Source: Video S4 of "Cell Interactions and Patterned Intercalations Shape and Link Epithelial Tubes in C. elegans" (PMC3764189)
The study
The authors film live C. elegans embryos with fluorescent reporters and follow individual cells as the pharynx, the intestine and the six-cell valve between them take shape. The valve cells (v1, three v2, two v3) start in the same primordium as the pharynx, called the cyst at this stage; the intestine has a separate primordium (E16 = 16-cell stage).

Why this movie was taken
To follow cells on the right side of the cyst-intestine interface, including valve cell v2R. No mutation or treatment is mentioned. One right sagittal plane is shown, cyst to the left, intestine to the right. Red: all plasma membranes (mCherry::PH). Green, per the paper: nuclei of marginal cells (mc), pm8 and v1, plus intestinal cells; green is not evident in the last frame. Top: embryo with boxed regions. Lower left: enlarged interface. Lower right: same view with traced cells: v1 orange, v3D red, pharyngeal muscle pm7R cyan, int1p (anterior intestinal cells) cream/yellow; the paper draws v2R in blue. Clock: minutes of embryogenesis, 336' to 416'; frame spacing and scale not given.

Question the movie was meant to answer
Do the cells at this interface, v2R in particular, change shape, position or neighbours over this period, and if so how and when?

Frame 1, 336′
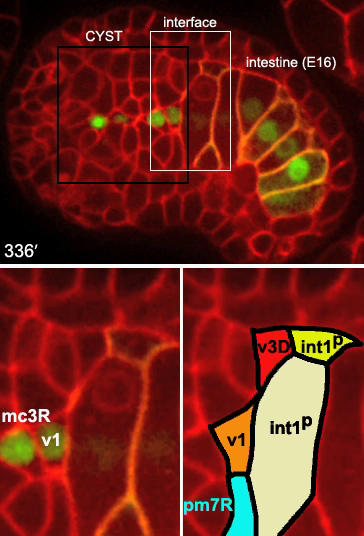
The embryo is building one continuous digestive tube from two separate primordia, the cyst (future pharynx plus valve) and the E16 intestine. In the mature animal, food pumped by the pharynx passes into the gut through the valve, whose six cells are stacked in order (v1, three v2, two v3) around a narrow lumen. All six begin in the cyst, so they have to reach the interface and become interposed between pharyngeal muscle and intestine. The movie asks whether cells on the right side, v2R especially, do this by changing shape, position or neighbours.

At 336′ the mature order does not yet exist in this plane. v1, a small wedge with its labelled nucleus just behind that of mc3R, directly touches a large int1p, and so does pharyngeal muscle pm7R beside it. A small v3D caps the dorsal corner against both int1p cells, and its ventral tip nearly meets v1. The tissues are thus already in contact, but with cyst cells of different fates abutting the gut. The intestinal cells are already tall and neatly arrayed. More posterior ones have clearly labelled nuclei, but int1p shows only a faint haze that continues equally into the cell behind it and misses a nucleus-sized ring, so its reporter expression is not established. v2R is not traced here. In the authors' 3D model of an earlier stage (307′, Video S1) it lies at the ventral end of the cyst's gut-facing side, well away from v3D, so it may be ventral to the cells traced here or outside this plane.

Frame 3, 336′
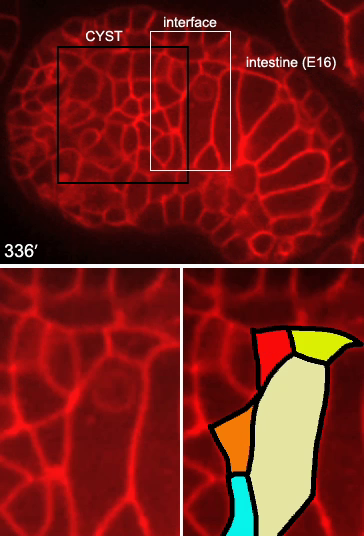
The interface has not changed: the clock still reads 336′, and v1, v3D, pm7R and both int1p cells keep the same outlines and contacts. The nuclear signal disappears from every labelled cell at once because only the membrane channel is now shown, so no cell has switched off its reporter.

With membranes alone, untraced cyst cells can be seen wedged between v1 and v3D, tapering toward the point where those two meet int1p. A cell there would need only a small extension along int1p to gain or widen contact with the gut. They are unlikely to include v2R, which the authors' 3D model at 307′ (Video S1) puts at the ventral end of the interface. In that model the cells dorsal to v1 on the right are mc3R and I6/M5, so these may be pharyngeal cells that still have to leave the gut face. That identity is a guess from position.

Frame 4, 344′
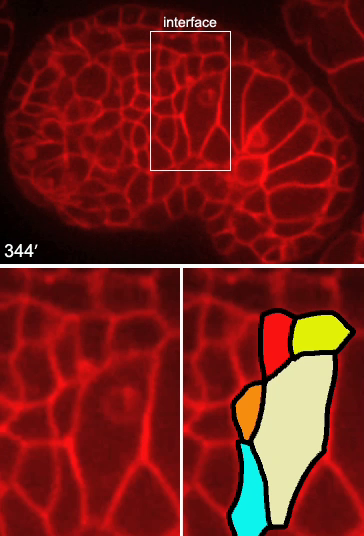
The cells at the interface are reshaping without yet changing neighbours: int1p still meets v3D, v1 and pm7R in the same dorsal-to-ventral order. v1 changes most. Its pointed anterior corner has drawn in, leaving a lens-shaped profile with about 40% less area, yet its edge on int1p is only about a tenth shorter. It is therefore compacting at its pharyngeal end more than withdrawing from the gut. The v1-pm7R junction has shifted dorsally, so pharyngeal muscle now reaches further up the gut face. v3D has become taller, but its border on the large int1p is about a fifth shorter.

The dorsal int1p also looks fuller, and the large int1p's posterior-ventral corner lies more dorsally. Because gut and cyst cells shift together, embryo movement or a slightly different section could explain part of this, including v1's smaller profile.

v2R is still untraced. Untraced cyst cells taper to the point where v1, v3D and int1p meet, but none has clearly opened a border on int1p there.

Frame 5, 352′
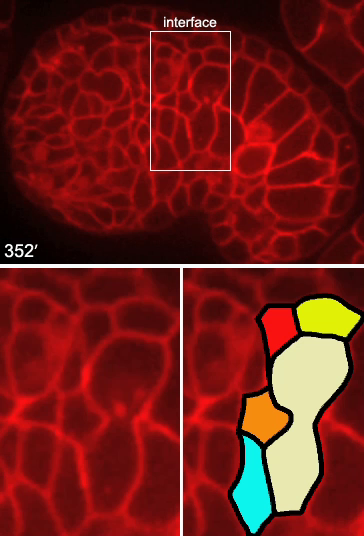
The large int1p cell is dividing, which temporarily deforms the gut side of the interface. Over these eight minutes it has gone from a smooth, tall profile to a dumbbell, with furrows on its anterior and posterior faces and a still-open neck between a rounded dorsal half and a ventral half. An actomyosin ring presumably drives the furrowing. In other work, the two anterior cells of the E16 gut divide dorsoventrally after polarising, and their four daughters form the first intestinal ring [PMC8245128].

v1 fills the anterior furrow with a blunt bulge, either pushing in or passively drawn by adhesion, and its border on int1p has lengthened by about a fifth.

v3D has shortened and its ventral tip has parted from v1. In the gap, untraced cyst tissue now borders int1p's dorsal half. This is probably not v2R: the authors' 3D model at almost this time (355′, Video S1) puts v2R on the ventral part of the right gut face, near the midline and ventral to v1. The cell in the gap may be a pharyngeal cell that still touches the gut. pm7R keeps its contact.

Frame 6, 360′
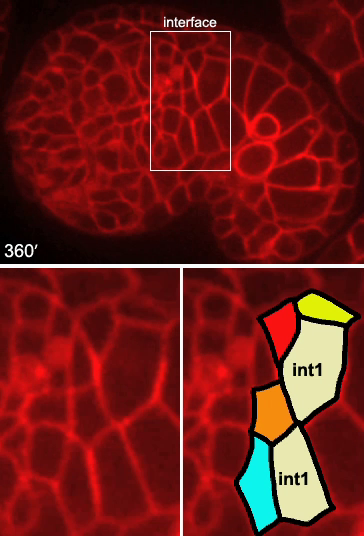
The large int1p has finished furrowing, so the gut's front face now offers the cyst two cells instead of one. Its open neck is gone, leaving a dorsal and a ventral int1 that have lost their mitotic rounding and become straight-sided. In this plane they meet almost at a point, with v1 in front and another intestinal cell, probably of the next ring, wedged in behind. Whether abscission is complete cannot be seen.

v1's blunt bulge has flattened into a shallow corner resting on that meeting point. This favours passive filling of the furrow over active invasion, and v1 keeps a broad border, now shared between both daughters. pm7R still touches the ventral one.

v3D has lengthened into a ventrally pointing wedge, extending its border along dorsal int1 and narrowing the gap to v1 by about a third. A slender untraced cyst cell still touches dorsal int1 there. It lies dorsal to v1, on the wrong side for v2R, so the advance of v3D may be displacing a pharyngeal cell from the gut face.

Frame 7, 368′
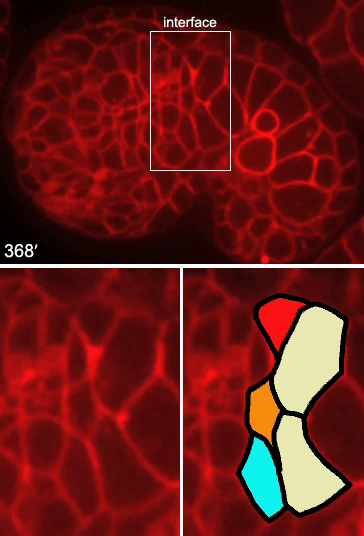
The valve cell v1 is changing shape along the gut's new front face and starting to interpose between pharyngeal muscle and intestine. Since 360′ v1 has narrowed, and its ventral corner has become a thin point wedged between pm7R and ventral int1. pm7R has lost the dorsal end of its gut border but keeps the rest. This is the direction the mature order requires, though whether v1 is extending actively or being reshaped by its neighbours is a guess.

The int1 daughters now share a short, definite border instead of a point, with v1 in front of it. Behind them the next intestinal cell bulges into ventral int1, leaving it concave, probably as packing readjusts after the division.

v3D is broader dorsally. The dorsalmost intestinal cell is no longer traced, so it may have left this plane. Between v3D's tip and v1, membrane signal has thickened against dorsal int1, perhaps an obliquely cut membrane or a fine protrusion. The slender untraced cyst cell lies just in front of it, so the gap between the two valve cells is not yet closed.

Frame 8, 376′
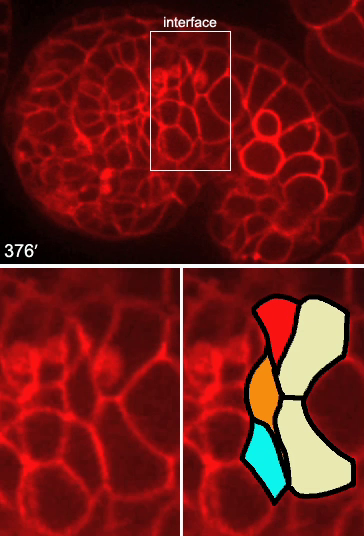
The valve cells are closing ranks between cyst and gut. v3D has extended its ventral tip along dorsal int1 until it overlaps v1's dorsal point, with v3D nearest the gut. This closes the gap present since 352′ and turns what was at most a point of contact at 336′ and 344′ into a real border. It fits the mature order, where v3 is closest to the intestine. v3D's tip moves ventrally although most neighbouring outlines drift dorsally, so its advance is not just tissue shift.

v1 has lengthened into a spindle. The tracing draws its ventral point on as a sliver down most of the pm7R-int1 border, which would nearly separate pharyngeal muscle from the gut. The membrane there is still a single line no wider than at 360′, so this separation is not resolved. v1's continued thinning could be directed extension or squeezing by neighbours.

The slender untraced cyst cell no longer reaches dorsal int1, as expected if the valve cells displace it. A bright rounded body now overlies dorsal int1's ventral part, perhaps a membrane fold or engulfed debris. The next intestinal cell indents both int1 daughters. Surrounding cell profiles have also changed, so a section shift may contribute.

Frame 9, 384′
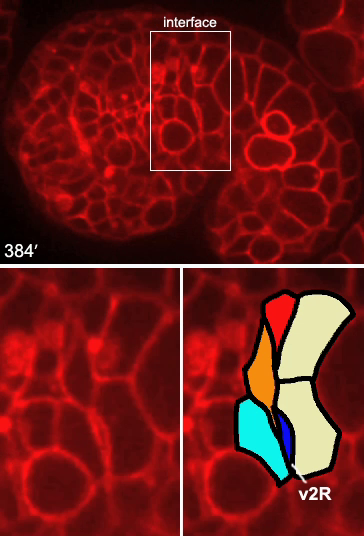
The valve cell v2R has entered this plane as a narrow sliver between ventral int1 and the pharyngeal side, where the single membrane line of 376′ has now split into a visible double line. v2R lies behind both pm7R and v1's ventral tail, so pharynx, v1, v2R and gut already follow the mature order locally. pm7R is now almost completely cut off from int1 in the tracing.

v2R appears beside ventral int1. That fits the authors' 3D model at 355′ (Video S1), where v2R sits near the ventral midline and already touches the right gut face. It has therefore probably spread dorsally and sideways from there along the gut, sliding in from beside this plane or extending a thin process. Its body is not visible, so one section cannot separate these routes from a small plane shift.

v1 has stretched dorsally in front of v3D, lengthening their overlap, while its traced ventral tail is shorter; part of the unresolved sliver at 376′ may have been v2R. The int1 daughters share a longer border as the next intestinal cell indents them less.

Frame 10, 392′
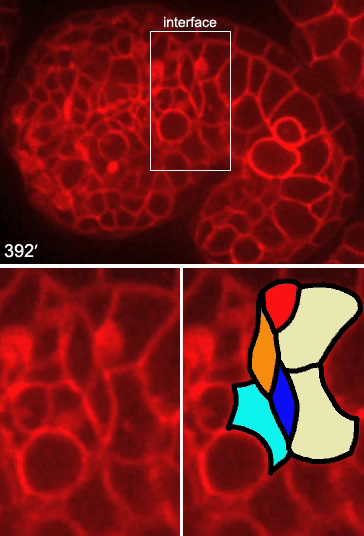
V2R is now taking over the gut's front face ahead of ventral int1. In eight minutes its sliver has opened into a spindle, with cytoplasm visible between two separate membranes. Its dorsal tip has climbed between v1 and ventral int1 to about the border shared by the int1 daughters. The gain is mainly dorsal; its ventral end has not advanced, and pm7R keeps a short contact with int1 below it.

v1 has lost its ventral tail and essentially all contact with ventral int1, so v2R has replaced it as that cell's neighbour. v1 still touches dorsal int1, because v3D has become shorter and blunter and their overlap has shrunk. The closure described at 376′ is therefore not steadily advancing.

v2R's clear broadening supports real entry into this region. Crawling along int1, or its body moving in from beside the plane, could both produce it. The next intestinal cell again indents ventral int1, so the easing noted at 384′ was temporary.

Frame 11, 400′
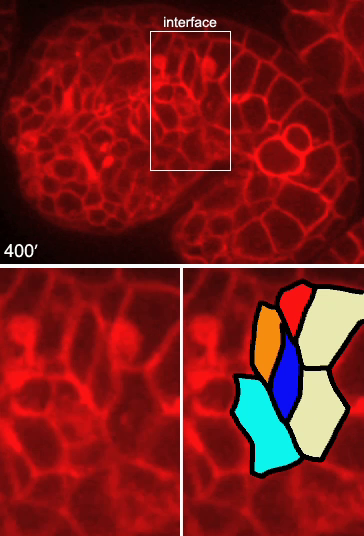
The valve cell v2R has pushed dorsally between v1 and the gut, so v1 no longer touches either int1 cell in this plane. v2R's dorsal tip has passed the border between the int1 daughters and reached v3D's ventral tip. v2R and v3D now line the front of dorsal int1 together, with v1 behind them on the pharyngeal side, as the mature order requires.

v2R is longer and broader, but its ventral end has also moved dorsally while the int1 border has barely shifted. It therefore seems to be travelling along the gut face as well as widening, probably by crawling, although more of its body could be entering the plane.

The traced pm7R has enlarged and regained border with ventral int1 below v2R. A membrane crosses the ventral part of that outline, so some of the regained contact may belong to another cell, and whether the muscle itself has returned to the gut is uncertain. The large round cell that indented pm7R is gone, perhaps having finished mitosis or left the section; ventral int1 has also lost its deep posterior indentation. Both changes could partly reflect a plane shift.

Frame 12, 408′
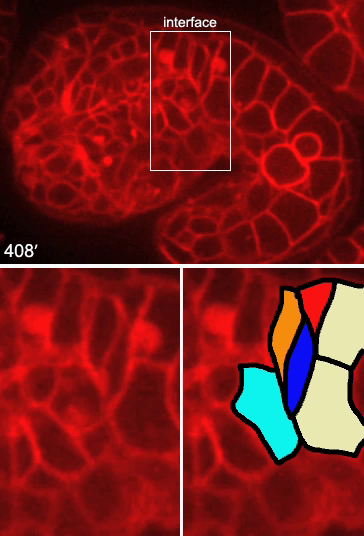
The valve cells are consolidating the new order rather than gaining ground along the gut. v2R slimmed slightly but kept its place: its dorsal tip still lies about as far past the border between the int1 daughters as at 400′, and its ventral end is little changed. It has therefore not continued the dorsal crawl I inferred there.

v1 changes most. It has thinned and lengthened, its dorsal end now level with the top of v3D and its ventral end drawn into a point between v2R and pm7R. v1 remains off both int1 cells, with v2R and v3D covering dorsal int1. Adhesion to v2R or squeezing by neighbours could stretch v1 this way.

The traced pm7R border on ventral int1 has shortened only by about a fifth since 400′. A clear membrane now runs from v2R's ventral tip across the pm7R outline, so the part touching int1 looks like a separate profile, and pm7R's own contact is doubtful. Ventral int1 looks fuller and is again indented from behind, so its shape keeps fluctuating. The tail has also moved forward under the body, probably as elongation begins, so tissue movement may contribute to these shifts.

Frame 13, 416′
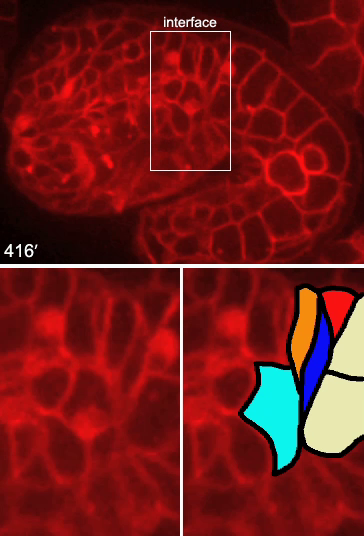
The valve cell v2R has resumed its dorsal advance, slotting between v1 and v3D. Its tip now runs along about two-thirds of v3D's anterior side, having only just overlapped v3D's tip at 408′. v1 loses half of its v3D border, and v2R gains border on dorsal int1 beneath a shortened v3D. The halt noted at 408′ was thus a pause. v2R's ventral end barely moves in the frame and tapers, so stretching or reshaping fits as well as crawling. The int1-int1 border has also dropped ventrally, exaggerating the climb.

Over this movie, v2R goes from untraced to a spindle separating v1 from the gut, giving a local order of pharynx, v1, v2R, then v3D or int1. Whether the arrangement is complete in this plane is unclear: the pm7R outline still borders ventral int1 below v2R, but a membrane divides that outline and the part on the gut may be another cell. The tail has advanced further, so elongation may strain these contacts, and one section cannot establish v2R's route or driving force.

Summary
The C. elegans pharynx and gut must be joined by a six-cell valve, so valve cells from the cyst have to settle between pharyngeal muscle and intestine. At 336′ this plane lacks that order: v1 and pm7R both touch int1p directly. At 352′ the large int1p cell is dividing, and v1 bulges into its furrow; by 360′ two int1 daughters face the cyst. From 360′ to 376′ v3D extends along dorsal int1 until it overlaps v1, while v1 thins and an untraced cyst cell loses the gut.

v2R is first traced at 384′, as a sliver against ventral int1. It widens by 392′ and by 400′ has replaced v1 at the gut face, meeting v3D. After little net advance at 408′, it slides between v1 and v3D by 416′, while v1 becomes long and narrow. pm7R's traced gut contact shrinks almost to nothing by 384′ and partly recovers by 400′, though a membrane inside its outline makes that recovery doubtful. Cell intercalation probably combines active extension with squeezing and adhesion, but membranes alone do not reveal the forces.

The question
Yes, the interface cells change shape, position and neighbours; the movie answers this clearly for this plane, and partly for v2R's whole path. v1 goes from a wedge touching int1p (336′) to a spindle off both int1 cells (400′ to 416′). v2R, untraced through 376′, appears at 384′, separates v1 from ventral int1 at 392′, reaches v3D at 400′ and lies between v1 and v3D at 416′. The sliver traced at 376′ is not resolved from a single membrane. The authors' 3D models (Video S1) put v2R at the ventral end of the interface at 307′ and near the ventral midline against the right gut face at 355′, so it probably spreads dorsally and sideways into this plane. How it moves remains open: crawling, stretching, entry of its body from beside the plane and section shift cannot be separated. Whether pm7R still touches ventral int1 at the end is uncertain.

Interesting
1. int1p divides (352′ to 360′) before v2R appears in this plane. Division might loosen the cyst-gut border and let v2R spread along it. The order is clear here; causation is a guess, since v2R already touches the gut ventrally at 355′ in Video S1. Test: block this division, as cdc-25.2 loss does [PMC8245128], and follow v2R in 3D.

2. v2R's dorsal end advances as a tapered tip at 384′ to 400′, pauses, and advances again, with v1 thinning beside it. This suggests v2R may crawl or extend between its neighbours, with moderate to low confidence because tissue moves too. Neighbouring cyst cells of the pm8 family do extend lamellipodia over these stages (Video S2). Test: label v2R alone with membrane and F-actin markers, image full volumes, and inhibit actin regulators in that cell.

3. A large, round, bright-membraned cell sits against the gut from 344′ on, with a smaller ring closely attached from 352′ to 416′. It could be a primordial germ cell with a lobe, which gut cells later cannibalise in other work [PMC9536838], or two separate cells. Identity is probable, the lobe less certain. Test: a germ-granule marker, 3D imaging, and nop-1 mutants, in which most germ cells fail to form lobes [PMC9536838].

